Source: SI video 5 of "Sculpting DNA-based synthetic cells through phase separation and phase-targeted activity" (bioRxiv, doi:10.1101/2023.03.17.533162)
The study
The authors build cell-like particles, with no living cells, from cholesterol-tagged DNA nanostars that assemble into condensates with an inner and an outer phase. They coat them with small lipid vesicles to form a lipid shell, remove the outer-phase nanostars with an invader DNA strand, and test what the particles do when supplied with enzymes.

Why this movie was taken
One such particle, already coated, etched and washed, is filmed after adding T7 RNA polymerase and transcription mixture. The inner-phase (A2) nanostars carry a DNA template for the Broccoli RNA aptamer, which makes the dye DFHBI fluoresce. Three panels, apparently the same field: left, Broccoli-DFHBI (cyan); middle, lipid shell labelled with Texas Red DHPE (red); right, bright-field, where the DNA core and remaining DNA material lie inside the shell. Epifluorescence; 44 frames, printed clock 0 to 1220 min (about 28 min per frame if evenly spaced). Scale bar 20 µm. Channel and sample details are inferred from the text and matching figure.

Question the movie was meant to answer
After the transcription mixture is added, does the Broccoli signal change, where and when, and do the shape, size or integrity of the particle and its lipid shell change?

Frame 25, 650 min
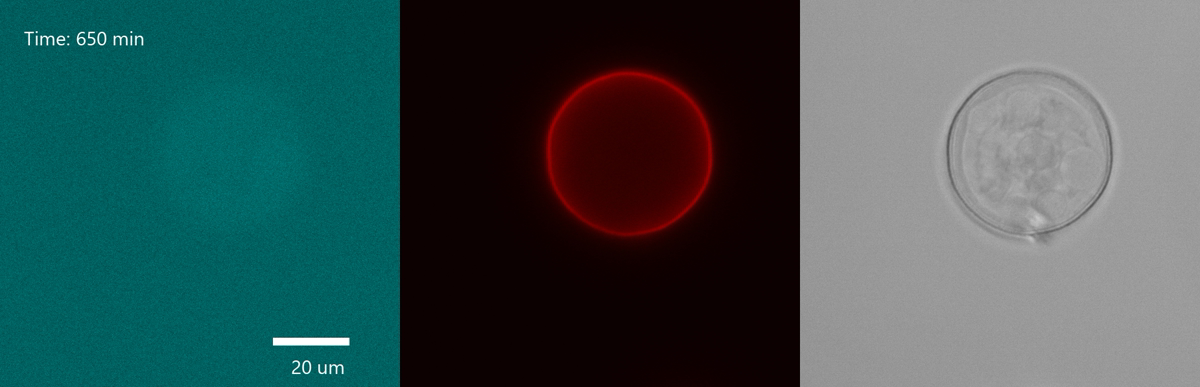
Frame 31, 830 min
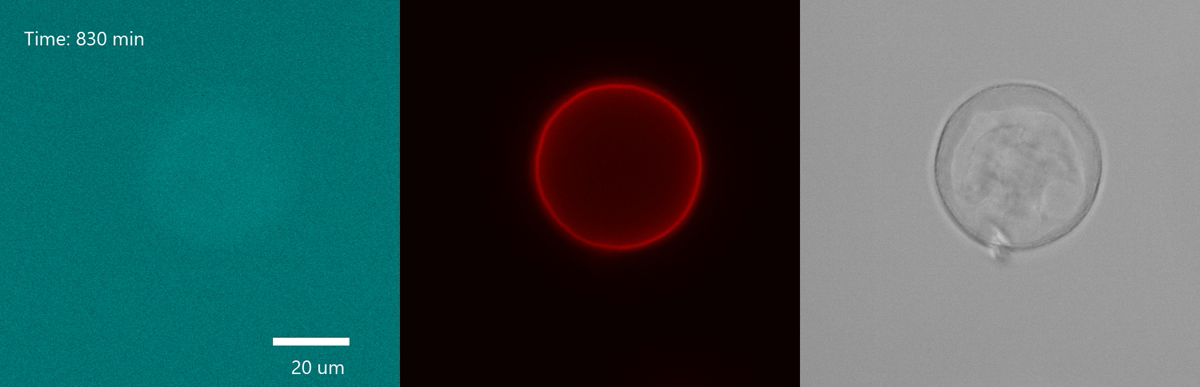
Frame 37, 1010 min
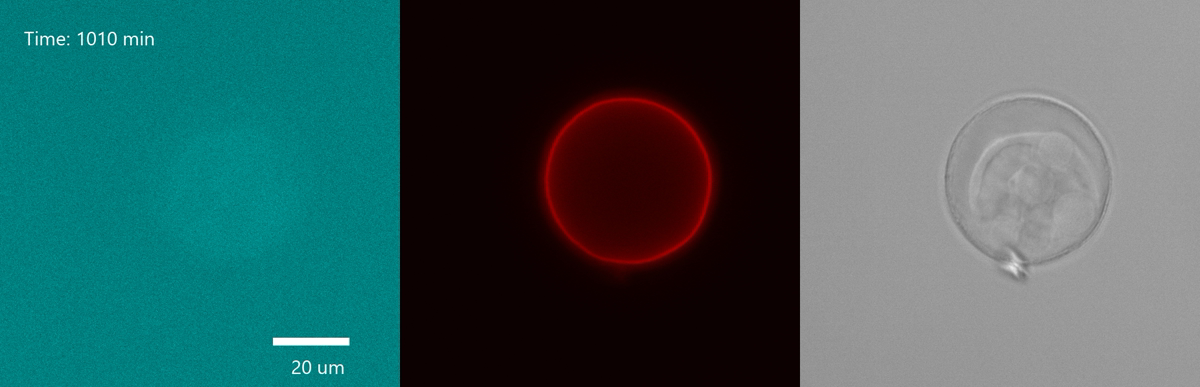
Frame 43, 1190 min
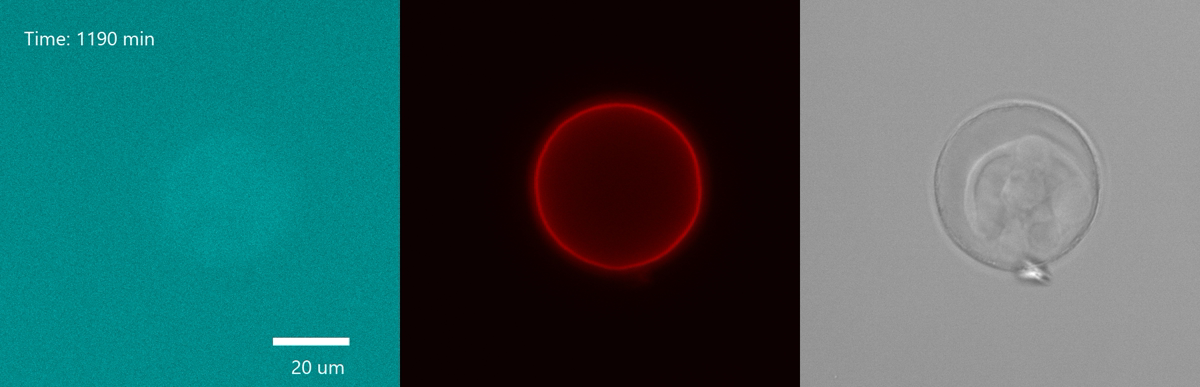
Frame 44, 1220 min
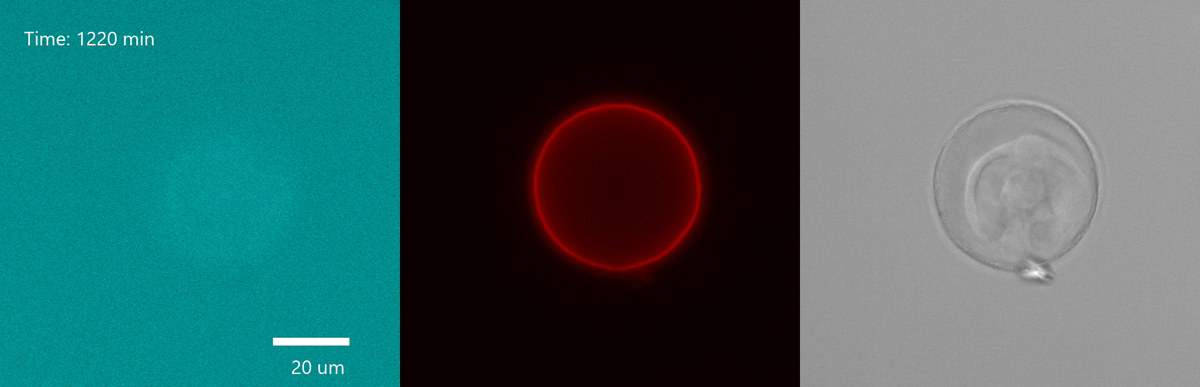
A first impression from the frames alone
The DNA core pulls away from an intact shell after 11–12 h, and stays close to it only beside the clump. The core nearly fills the shell for about 10 h. A one-sided gap then opens, from about 3 µm near 740 min to 8.5–9.5 µm late on, while the shell stays round and about 43 µm wide. The background predicts no second, delayed structural change. It begins after the core's Broccoli excess has nearly levelled (about 650 min), so ongoing RNA build-up does not obviously drive it. Candidate causes are guesses: falling free magnesium as pyrophosphate is released, crowding by RNA in the lumen, slow strand loss, or late failure of cholesterol-mediated adhesion between core and lipid. The retained contact at the clump suggests local adhesion or a tether. The result resembles a nucleus-like body in a fluid lumen, formed without a designed trigger.

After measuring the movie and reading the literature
DNA core swells, then slowly shrinks inside shell
In three of three filmed DNA-based synthetic cells making RNA, the outline of the inner DNA core grows for several hours and then slowly draws back inside a lipid shell that keeps its size to within about 3%; in this movie the particle probably also rolls at 12–14 hours, which makes the gap appear to open suddenly.

What is missing comes first: no control without transcription and no time-resolved z-stack was available, so cause and core volume are untested.

The one-sided gap is real and the reader's sizes are about right. The start time, the link to Broccoli levelling and the role of the clump need correction.

The shell becomes round in the first hours and stays 41.8–42.4 µm wide. Inside it the DNA core swells, is largest at roughly 4–8 h, then slowly retreats. On the left ray the edge withdraws at 0.14 µm/h before 740 min and 0.24–0.34 µm/h after 890 min. The Broccoli-bright area falls from about 1,280 µm² at 260 min to 950 at 1,220 min.

On this slow change sits a jump. Between 740 and 860 min the upper core edge drops about 5 µm. In those frames the particle travels about 6 µm and the bright clump swings into profile. That looks like a roll, so I infer that much of the sudden opening is a changed view of an eccentric core. Two measurements resist this. A rigid sphere would give only a small widening, and the core's in-plane turn (about 5°) falls short of the clump's (about 12°). Real peeling remains at about 35%. A later step, at 1,070 min, is a clean in-plane turn of 18° by both.

The slow retreat is seen in 3 of 3 particles; the jump in 1 of 3. In SI video 6 the core edge rises and then falls about 7 µm without a jump, and core area drops 29% while shell area falls 3%; in SI video 7 the figures are 18% and 3%. These are three movies chosen by the authors.

The paper shows this particle, gap included, in Fig. S8b without comment. It reports that outer size peaks near 8 h and then falls slightly, and explains swelling by transient osmotic pressure from RNA. Its measure follows the outermost edge, so a core shrinking inside a stable shell would be missed. Similar unetched, lipid-free condensates did not change size; osmotic swelling by enzyme products is known in DNA droplets.

Deswelling as RNA leaks is the leading cause at only about 40%, because Broccoli excess keeps rising while the core shrinks here and in SI video 7. The decisive test is confocal stacks of labelled core and shell from 6 to 20 h, with and without polymerase.

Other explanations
A. Real abrupt peel-off of the core from the upper shell at 12–14 h, with imbalance then causing the roll: about 35%. For: jump exceeds the spherical-core prediction; Broccoli centroid moves about 1.8 µm towards the clump side; imperfect core–clump co-rotation. Against: a tilted non-spherical core would look the same; the other two particles retreat smoothly.
B. Pure viewing artefact with no core change: under 10%. Against: continued retreat in f33–38 and f39–44 and in SI videos 6 and 7.
C. Stage drift or focus change alone: under 5% as the whole cause. It cannot turn clump and core together by 18° at frames 38–39; part of the translation may be drift, as there is no fixed reference in the field.
D. Magnesium loss to pyrophosphate, RNA crowding, or gradual strand loss: possible, untested.
E. Clump as tether: cannot tell. Equal turns at frames 38–39 show coupling, not attachment at that site.

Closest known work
Nearest: the source preprint 10.1101/2023.03.17.533162 (opened). Same system; outer size rises, then slightly falls after about 8 h. Left as new: separating core from shell, which shows the core retreating (3 of 3) while the shell stays within about 3%.
PMC9523701 (Leathers et al. 2022; opened, passages read): same kind of template and Broccoli product in lipid-free, unetched nanostar condensates; nucleus and overall size reported unchanged. This counts against transcription alone being sufficient.
PMC10275875 (opened, passages read): enzyme-made fragments in DNA nanostar droplets swell vacuoles by osmotic pressure; suggests transcription might do likewise. Differs: degradation, liquid droplets, repeated bursts, no shell.
PMC12423304 (queried for swelling and shrinking terms, no match). PMC12376574 (search-result abstract only, not opened).

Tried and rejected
Repeated or spliced frames: no duplicates, all frame differences non-zero. Thresholded red mask as shell measure in this movie: biased by halo, replaced by rim circle fit. Direct core-texture correlation between frames 28 and 33: failed (0.29), not used. Edge track on the 225° ray before the roll: jumps between edges, rejected. Background fluorescence as an absolute clock: display scaling unknown, so only trends were used. Rotation in SI videos 6 and 7 was judged by eye and by the small centroid range, not measured.

